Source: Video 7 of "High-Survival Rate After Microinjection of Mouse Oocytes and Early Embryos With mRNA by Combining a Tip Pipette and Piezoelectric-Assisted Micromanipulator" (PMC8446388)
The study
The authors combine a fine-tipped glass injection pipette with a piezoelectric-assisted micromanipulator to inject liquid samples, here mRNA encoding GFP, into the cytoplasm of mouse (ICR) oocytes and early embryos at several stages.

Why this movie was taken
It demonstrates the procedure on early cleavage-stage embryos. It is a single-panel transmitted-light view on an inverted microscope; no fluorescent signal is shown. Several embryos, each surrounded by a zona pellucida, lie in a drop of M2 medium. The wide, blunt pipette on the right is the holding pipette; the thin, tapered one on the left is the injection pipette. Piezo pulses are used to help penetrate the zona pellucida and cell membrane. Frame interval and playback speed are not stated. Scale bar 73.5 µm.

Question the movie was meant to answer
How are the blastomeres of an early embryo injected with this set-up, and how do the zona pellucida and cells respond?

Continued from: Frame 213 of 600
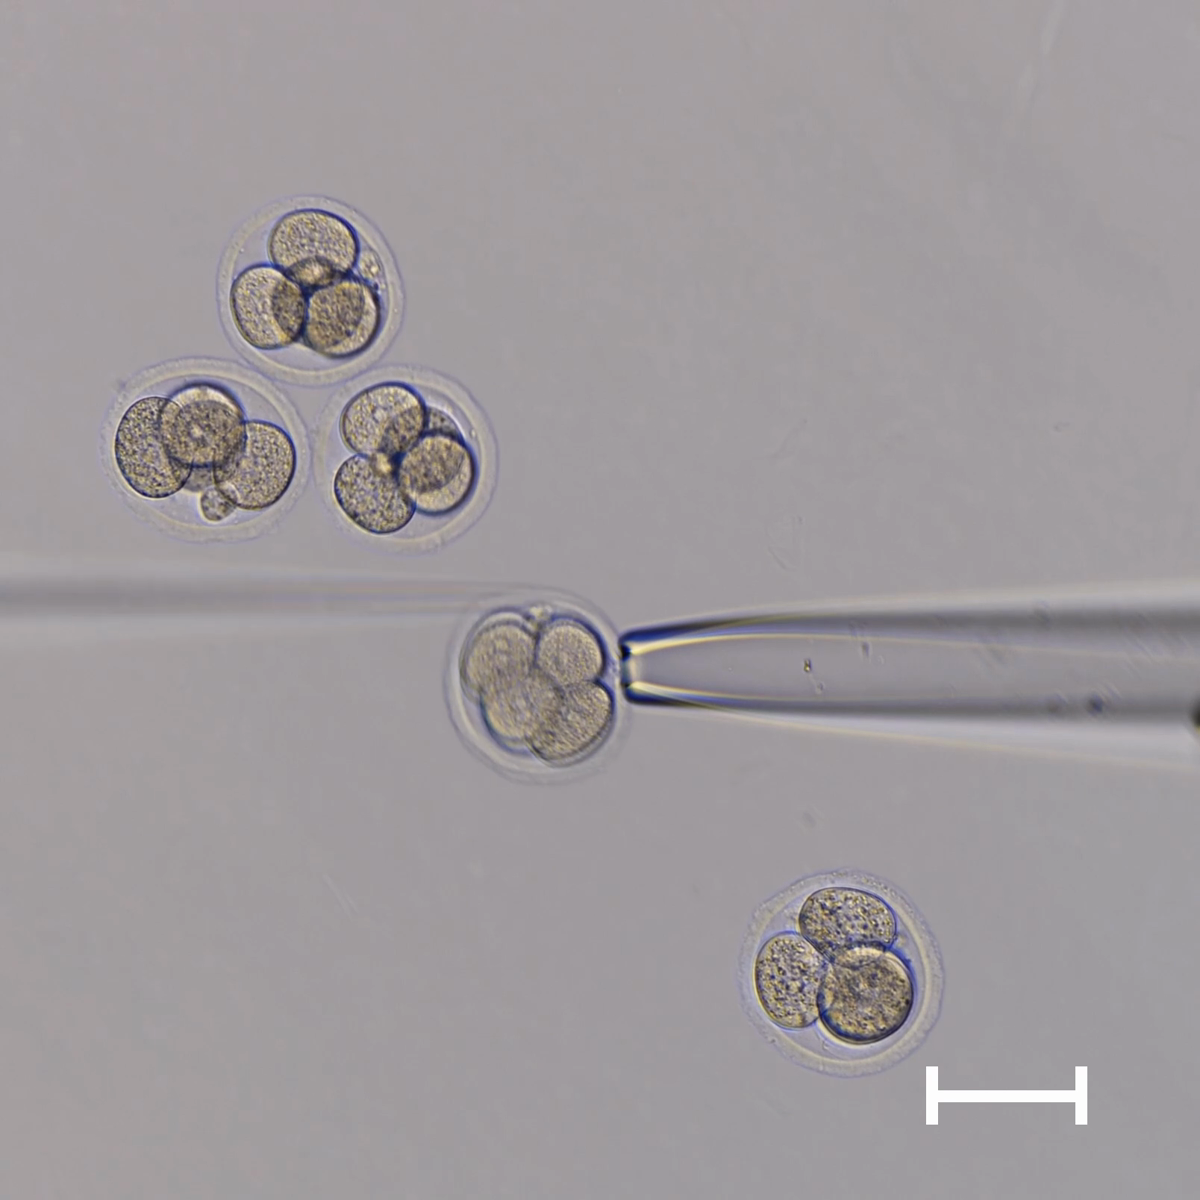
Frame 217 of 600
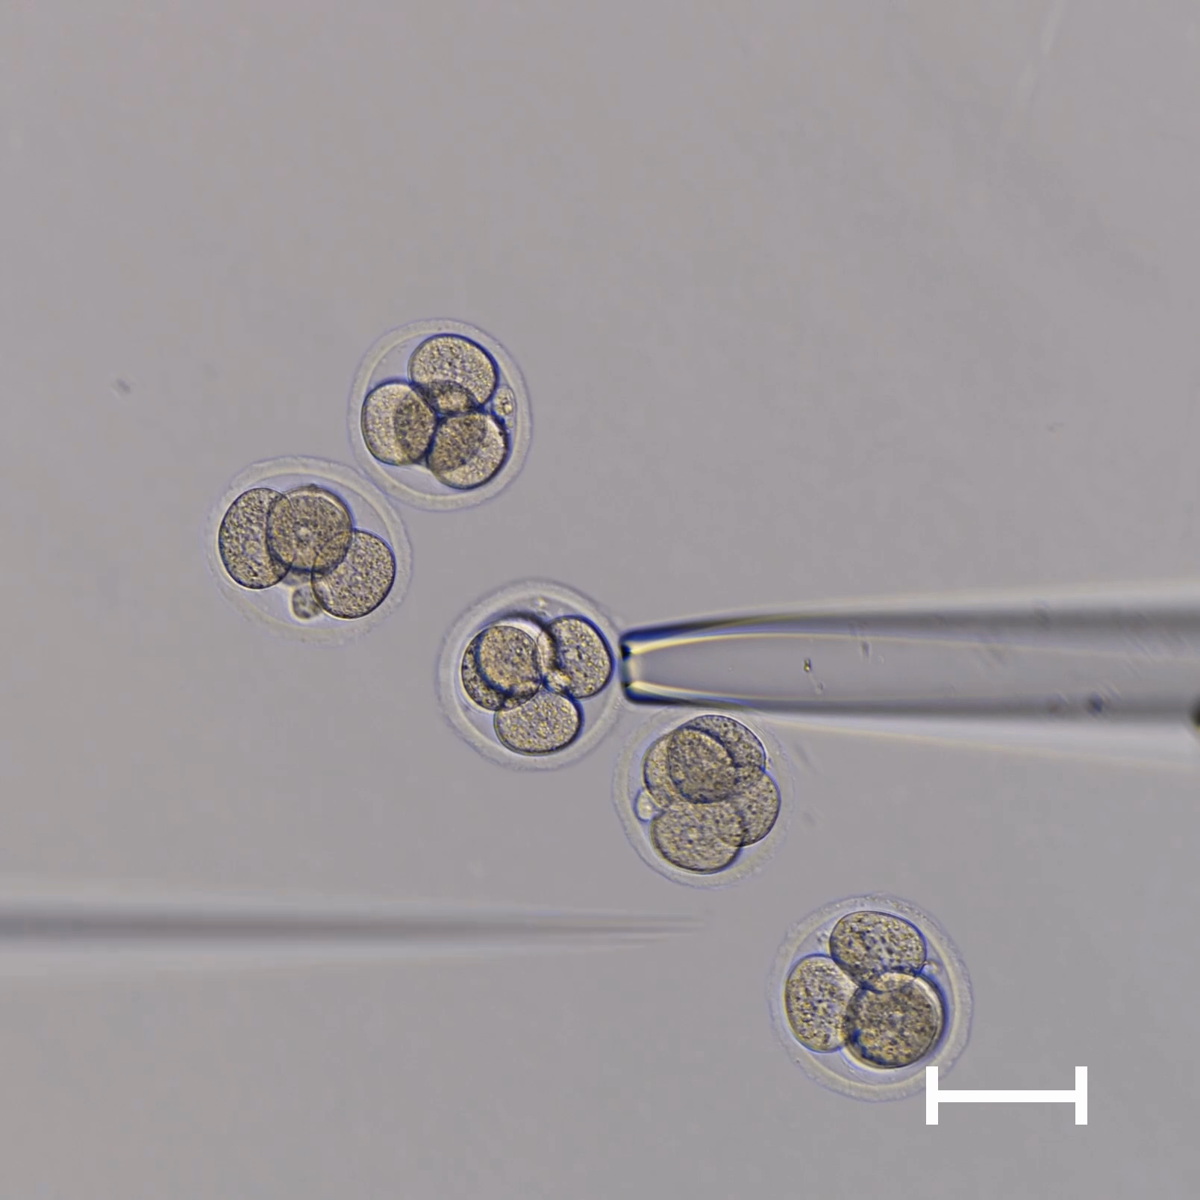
The second embryo has come off the holder for a third, and it seems to have survived its probable injection. Now in focus, it shows four smooth, evenly granular blastomeres with the probable polar body at their edge, settling the blurred view in the last note: none looks clearly swollen, collapsed or dark. The membrane that probably broke during the dwell has therefore probably resealed, though a later, slower leak cannot be excluded, and GFP mRNA delivery remains unproven.

The third embryo has rolled on its way in, its four blastomeres turning together inside an undented zona. Two overlap while the others lie apart, a roughly tetrahedral packing typical of mouse 4-cell embryos whose two second-cleavage planes are crossed. The cells' rounded outlines show that adhesion is still weak, so the zona helps keep them together.

Nearby embryos moved much farther than the first, treated one, so a simple stage shift cannot explain it; the sweeping pipette and dragged medium probably contributed. The injection tip is clear of the third embryo, with no puncture begun.

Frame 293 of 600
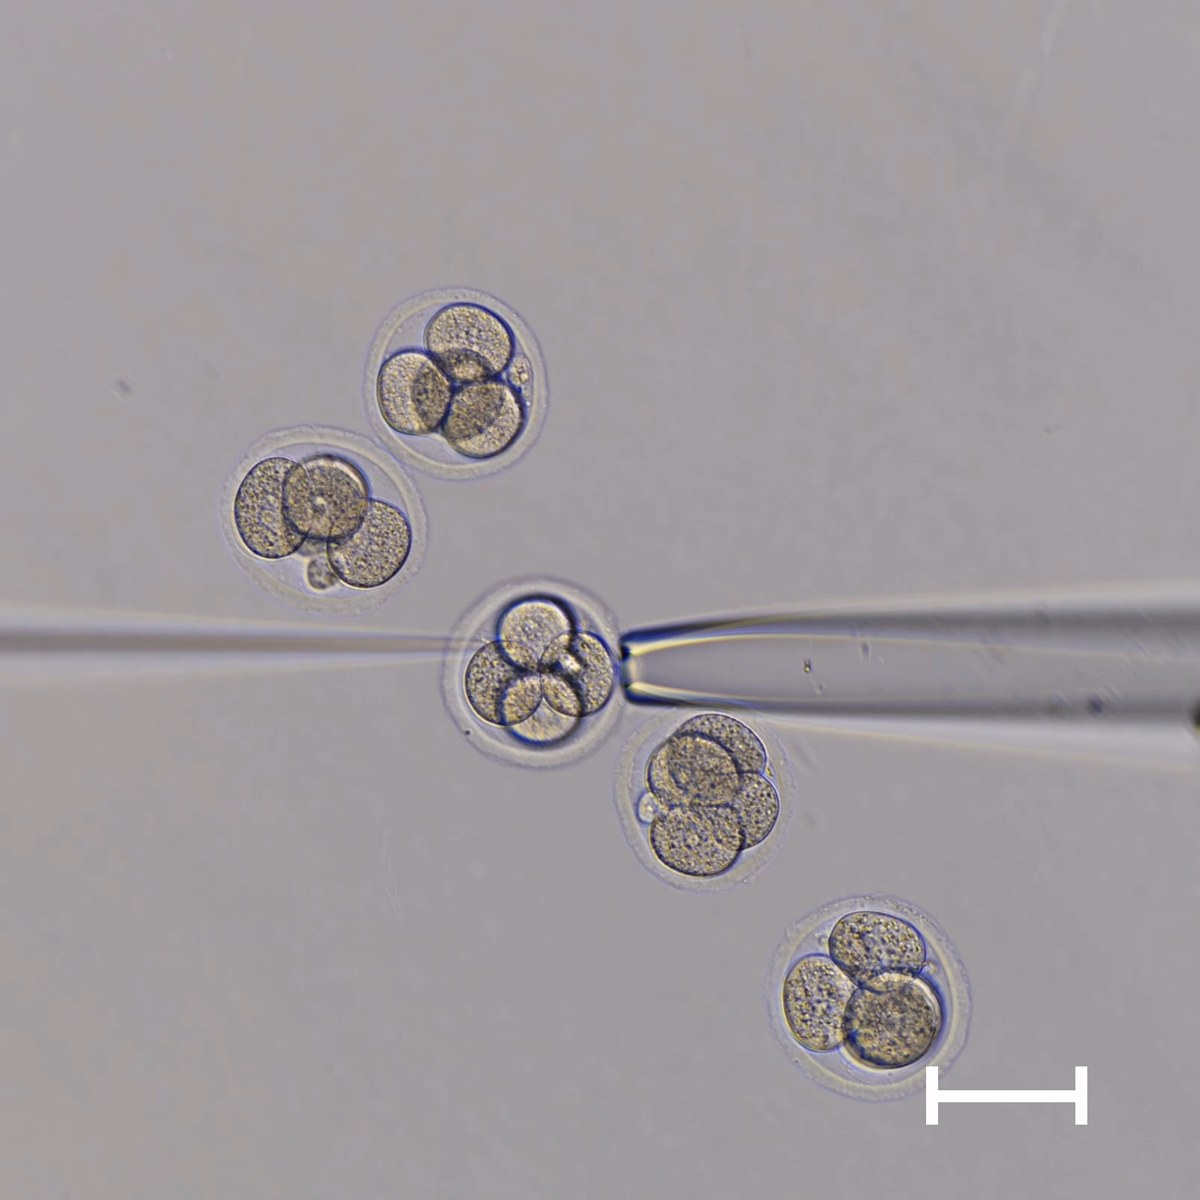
The third embryo has been turned and steadied, its zona has probably been pierced, and its upper blastomere is now being pushed inward by the tip. Early on its four blastomeres rolled together inside the shell. They are now all visible, with the lower cell overlapping its two side neighbours, which supports the tetrahedral packing described earlier.

The injection pipette then pressed the upper side of the zona several times. Each time the shell flattened there and the blastomere beneath flattened with it, and both rounded up once the pipette left. The zona is thus elastic enough to dent visibly and recover under a sideways push.

The tip next came to face the side away from the holder and advanced past the zona near the meeting of two blastomeres. Here the shell stays round, unlike during the sideways presses, which suits local piezo drilling. The upper blastomere has moved about 7 µm toward the holder, far edge included, so it is mostly displaced bodily, as a weakly adherent cell in fluid would be. The tip is therefore probably inside the shell and touching that cell, but its membrane has not visibly broken.

The two treated embryos keep smooth, granular, unswollen blastomeres, without lysis.

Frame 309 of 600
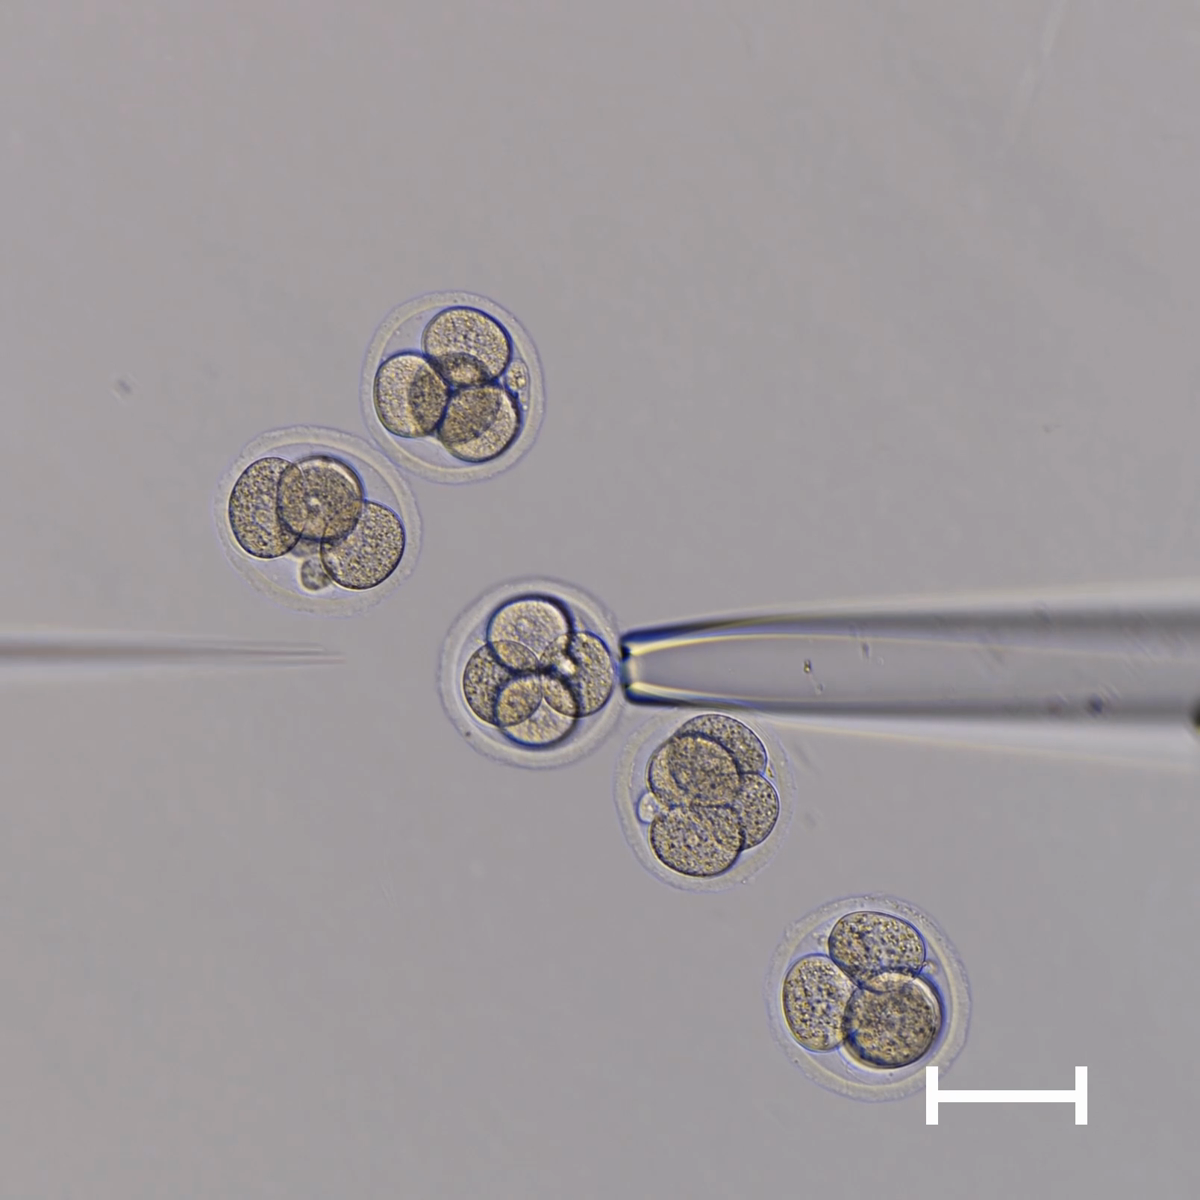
The upper blastomere of the third embryo has been released by a sudden recoil while the pipette was still there, and probably took in some liquid, before the embryo came through intact. For most of this interval the tip kept pushing the cell, to about 9 µm from its starting place. Then its near edge sprang back 2–3 µm within about two frames, and a darker, less evenly granular patch appeared deep in this cell and lasted until withdrawal. The membrane probably broke around the tip and relaxed, as in the second embryo, with the patch marking injected liquid or granules pushed aside. The overlapping neighbour also shifted, so some of the change could come from movement.

When the pipette was withdrawn, the cell returned nearly to its original position while the zona hardly moved on the holder. This completes the release of the earlier push. The two nearest neighbours drifted slightly, probably in dragged medium.

The shell shows no visible tear, and all four cells keep sharp borders and granular cytoplasm. The probable membrane wound was therefore small and probably resealed; mRNA delivery remains unproven.

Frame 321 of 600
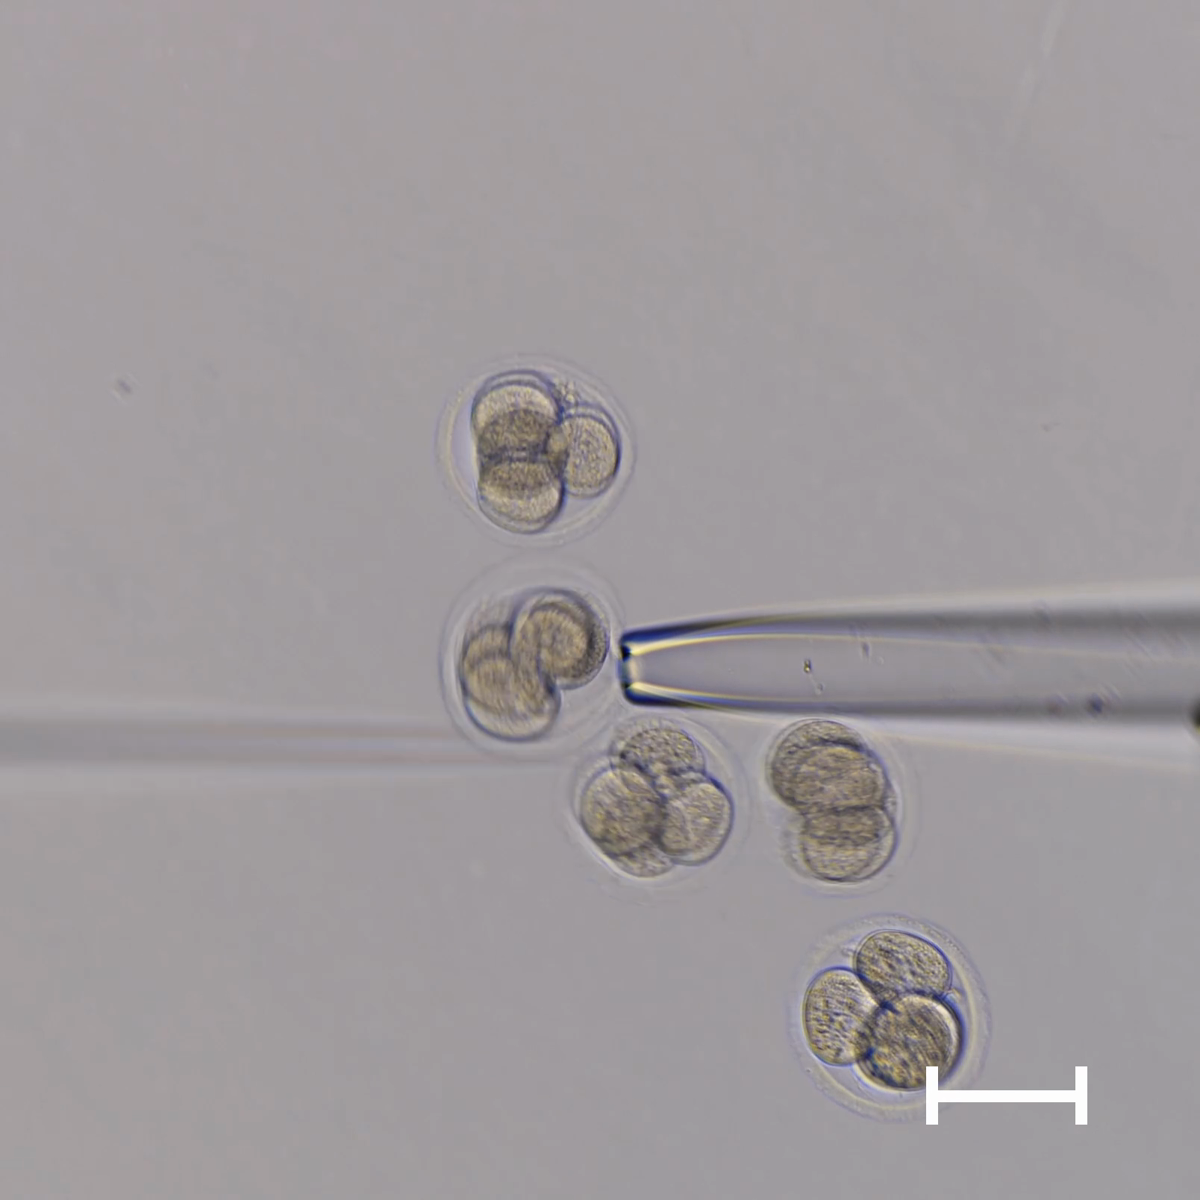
The third embryo has been released after only one visible injection attempt, and a fourth has taken its place. The pipette returned along its upper side and pushed it downward; the embryo slid and tilted against the holder before coming free. Its shell stayed round, so the force mostly turned the whole embryo instead of squashing it. If that attempt delivered mRNA, it probably reached only one of the four blastomeres. Since the cytoplasm is already divided, GFP would then be mosaic, confined to that cell and its descendants.

The change-over was abrupt, and the neighbours turned and shifted too, as contact and dragged medium would explain. By position, the newcomer is probably the nearer of the two untreated embryos.

The released embryo still shows four blastomeres in a new view, and neither earlier-treated embryo shows obvious lysis, though blur hides slight swelling. The newcomer's cells are too blurred to count or judge, and no puncture has begun.

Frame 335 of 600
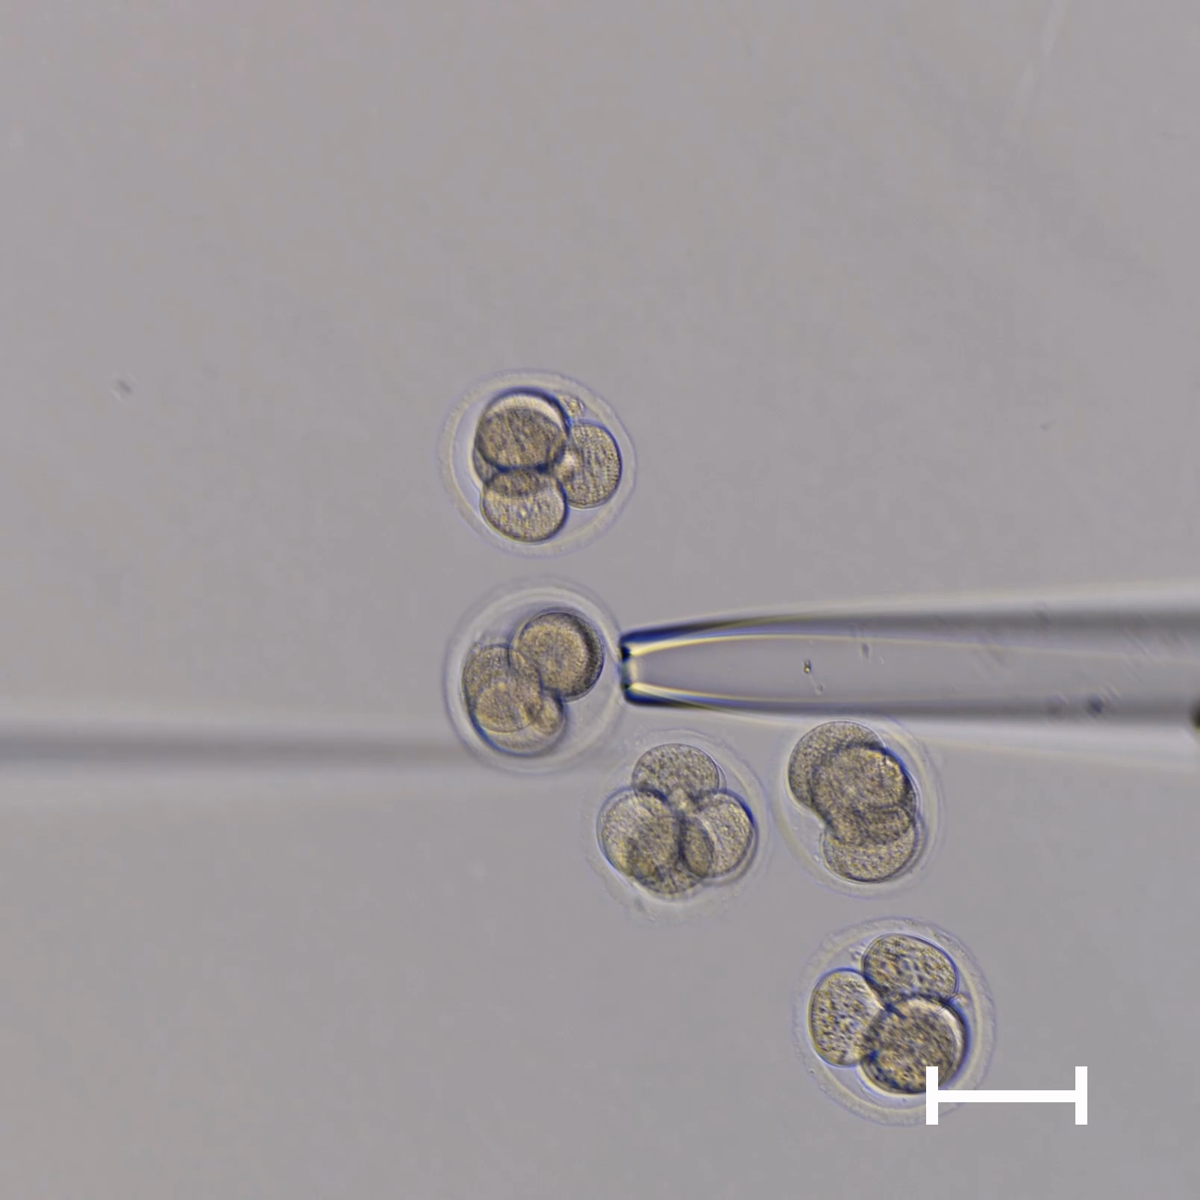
The fourth embryo has settled against the holder and is still untreated; its cells are now clear enough to count. One blastomere faces the holder and three overlap on the far side, with a small body among them that is probably a polar body, so it too looks like a 4-cell embryo. Its blastomeres are smooth and rounded within an undented zona. The overlapping cluster would make it hard to aim at one chosen cell, while the holder-side cell stands more apart.

The injection pipette moved around this embryo's far and lower sides but stayed mostly out of its focal plane, with no sign of puncture. The embryo's brief late wobble left its cell arrangement almost unchanged, which suggests a light brush or dragged medium.

The embryo just below the holder, probably the third one, has drifted slightly and come into focus. All four cells have sharp borders and even granularity, which strengthens the case that its attempt left no large unsealed wound, though delivery remains unproven.

